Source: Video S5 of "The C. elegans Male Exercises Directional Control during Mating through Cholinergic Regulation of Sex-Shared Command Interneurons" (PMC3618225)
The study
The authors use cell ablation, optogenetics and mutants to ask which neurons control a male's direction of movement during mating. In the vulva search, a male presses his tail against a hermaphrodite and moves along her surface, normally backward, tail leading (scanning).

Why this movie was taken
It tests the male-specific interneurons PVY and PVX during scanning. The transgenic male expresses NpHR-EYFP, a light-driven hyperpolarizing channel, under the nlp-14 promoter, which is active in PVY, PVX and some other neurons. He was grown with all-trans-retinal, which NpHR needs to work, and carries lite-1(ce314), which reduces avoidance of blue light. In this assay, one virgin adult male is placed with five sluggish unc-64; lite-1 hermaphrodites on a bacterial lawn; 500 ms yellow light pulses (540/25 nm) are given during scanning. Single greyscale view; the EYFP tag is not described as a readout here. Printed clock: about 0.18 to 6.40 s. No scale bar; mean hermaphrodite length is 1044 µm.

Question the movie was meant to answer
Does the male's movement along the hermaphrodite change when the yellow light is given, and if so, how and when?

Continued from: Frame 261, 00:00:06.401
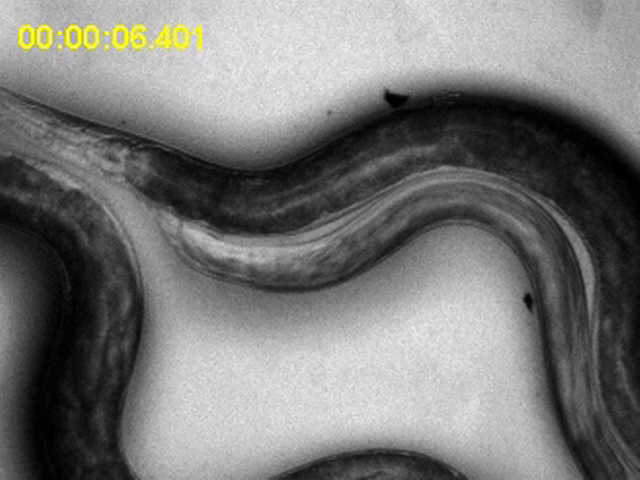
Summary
During scanning, the male's rays and other tail sensilla detect his partner, and his motor circuit drives him backward, probably through AVA and A-type motor neurons. PVY, PVX and other nlp-14 neurons are thought to help sustain that drive; in wiring studies the cholinergic PVY and PVX output to AVA (PMC7609048).

From 0.18 to 1.45 s he backed around her tail, his head following while his tail advanced along her opposite flank. The field brightened sharply just after 1.39 s, probably a yellow pulse. His whole body had braked by 1.51 s, was almost still at 1.57 s, and his head moved forward from 1.63 s at about a third of his backing speed; his posterior followed slightly from about 1.8 s. The light dimmed around 2.17–2.23 s; he began backing again at about 2.3 s and was near full speed by 2.42 s.

Apart from unreadable views during stage movement near 2.9–3.0 and 3.5 s, he then scanned headward along her until the field brightened again near 4.89 s. His tail had slowed to about a third by 5.01 s and was still from about 5.13–5.19 s. After dimming near 5.62–5.68 s, it slid headward again from about 5.74 s. His tail stayed close to her wherever it could be seen.

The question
Yes, his movement changed with both probable pulses: he braked about 0.1–0.2 s after brightening, stopped within about 0.3 s, and resumed roughly 0.1–0.2 s after dimming. In the first pulse he clearly moved forward (1.63–2.23 s). In the second his tail stopped (about 5.13–5.68 s), then resumed (through 6.40 s); his head was out of view, so forward movement there is unproven. A companion movie of a male grown without retinal supports the reading: through a similar bright period he slowed but kept backing, and did not reverse. The behavioural answer is clear for this male, although pulse times are inferred from brightness. Mechanism is only partly addressed: with one animal per condition and a promoter active beyond PVY and PVX, other neurons remain possible.

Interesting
First, his tail seemed to stay against her while backing failed. Contact posture and travel direction may therefore be controlled separately, with nlp-14 neurons needed more for direction. I am moderately sure, since adhesion or passive posture could also hold him. In other work, ablating PHD, putative proprioceptors that synapse onto PVY and PVX, also made males switch direction more often while scanning (PMC7609048). Longer silencing, with ventral muscle calcium imaging and tail tracking, would test this.

Second, the pulses had different outcomes: forward movement led by the anterior, then a tail stop. Silencing may mainly remove backward drive, with forward movement depending on posture or AVB activity. My confidence is low, because his head was out of view. Whole-body tracking over many pulses, with AVA and AVB imaging, would show whether the difference is real.

Third, his body sometimes fed backward faster than his tail advanced, so slack collected ahead of the tail (3.08–3.44 s) and was later spent as tail advance (3.62–4.41 s). The slack itself is clear; its cause, tail friction or a separately timed posterior wave, is a guess. Curvature tracking with posterior motor neuron imaging, or ray ablation, could separate these.

